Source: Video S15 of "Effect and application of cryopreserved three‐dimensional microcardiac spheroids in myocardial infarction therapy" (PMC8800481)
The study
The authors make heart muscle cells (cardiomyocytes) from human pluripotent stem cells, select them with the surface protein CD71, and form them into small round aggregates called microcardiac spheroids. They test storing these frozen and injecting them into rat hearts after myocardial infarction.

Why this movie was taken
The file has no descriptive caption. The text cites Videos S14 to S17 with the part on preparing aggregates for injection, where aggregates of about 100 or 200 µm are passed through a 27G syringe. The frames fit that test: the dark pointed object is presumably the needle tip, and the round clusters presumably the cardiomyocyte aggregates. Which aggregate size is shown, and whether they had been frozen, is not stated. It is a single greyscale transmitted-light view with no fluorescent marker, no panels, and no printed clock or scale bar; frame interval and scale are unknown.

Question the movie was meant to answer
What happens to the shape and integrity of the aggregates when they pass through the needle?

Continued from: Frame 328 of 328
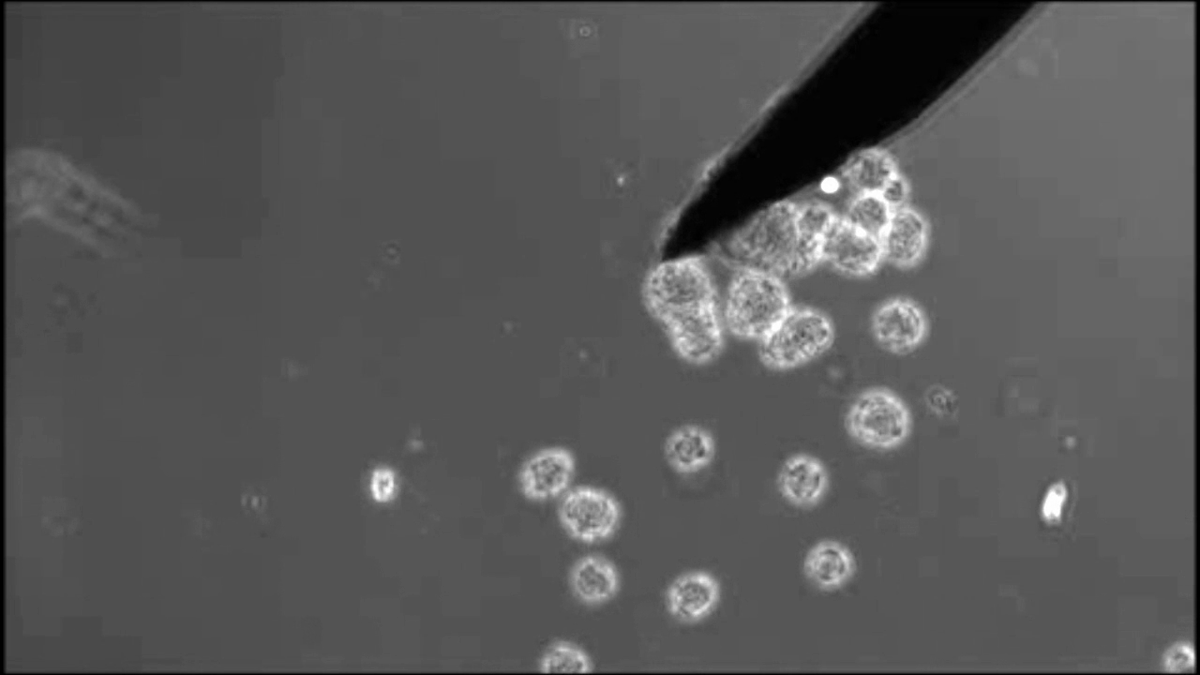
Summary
Microcardiac spheroids are small tissues of human stem-cell-derived cardiomyocytes. From other work, N-cadherin junctions, desmosomes and matrix probably supply the cohesion tested here. The frame interval is unknown, so times are frame numbers. At frame 1 one aggregate already lies free beside the shaft; at frame 11 a jet shoots out the next. By frame 29 aggregates are leaving in pulses as compact bodies, and by frame 44 some collect at the bevel. Between frames 54 and 119 bright-cored bodies become granular, cell-rich tissues one after another while a fixed mark stays about equally sharp, so they are probably settling. The last bodies clearly delivered appear by about frame 207. Between frames 94 and 262 newcomers repeatedly cross older aggregates; the crossed tissues stay whole and the pairs separate, so brief overlap or contact caused no visible fusion. From about 258 to 303 the mobile aggregates drift and rock with the liquid and remain intact. Focus shifts near frames 255 to 275 and 310 alter texture without changing the tissues. At frame 328 about ten free, mostly round aggregates and a packed group by the needle remain, with borders visible between many lobes and no cloud of single cells.

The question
The aggregates emerge as cohesive, mostly round or oval bodies, with no obvious breakup. Frames 119, 224 and 328 show this best: outlines are complete, cellular texture is continuous, and no cells visibly scatter. Video S14 of the same study shows what dispersal would look like: there a needle of similar apparent width releases a spreading cloud of small bodies, with more than 100 specks detected, against only about 5 to 14 here by the same count and no clear rise during delivery. Free aggregates span roughly 130 to 230 µm, depending on how much of the bright rim is counted, if the shaft is a standard 27G, so they would take up most of the bore. The movie answers the question partly. Gross integrity after ejection is clear, but passage inside the opaque needle is hidden, no aggregate is seen before loading, and early elongation was partly motion blur. It therefore cannot measure deformation or recovery, exclude loss of a few cells, or report viability, membrane damage or beating.

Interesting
1. Aggregates at the needle stay packed from frame 54 to 328, while free ones separate after contact. Weak flow, settling or sticky matrix or DNA could hold them, possibly reducing the delivered dose. The retention is clear; its cause is uncertain. Gentle flushing, DNase and counts of needle-retained aggregates would test it.

2. Some aggregates are not round. The dumbbell of frame 29 can be followed to the two-lobed tissue at the needle tip at frame 328, an oval body persists beside it, and one free aggregate remains slightly oval. They may have joined before injection or be recovering slowly; cardiac spheroids placed in contact fuse over days (PMC7854667), far slower than ejection. I am moderately sure of the shapes, not of the cause. Imaging before and after passage, differently labelled spheroids and compression-recovery tests would help.

3. Faint material shows along the needle's opposite side from about frame 257, with specks and small bright bodies elsewhere. These could be shed cells, fragments, matrix or debris; confidence is low. Nuclear and viability dyes, lactate dehydrogenase release and single-cell counts, compared with uninjected controls, would reveal subtle damage.

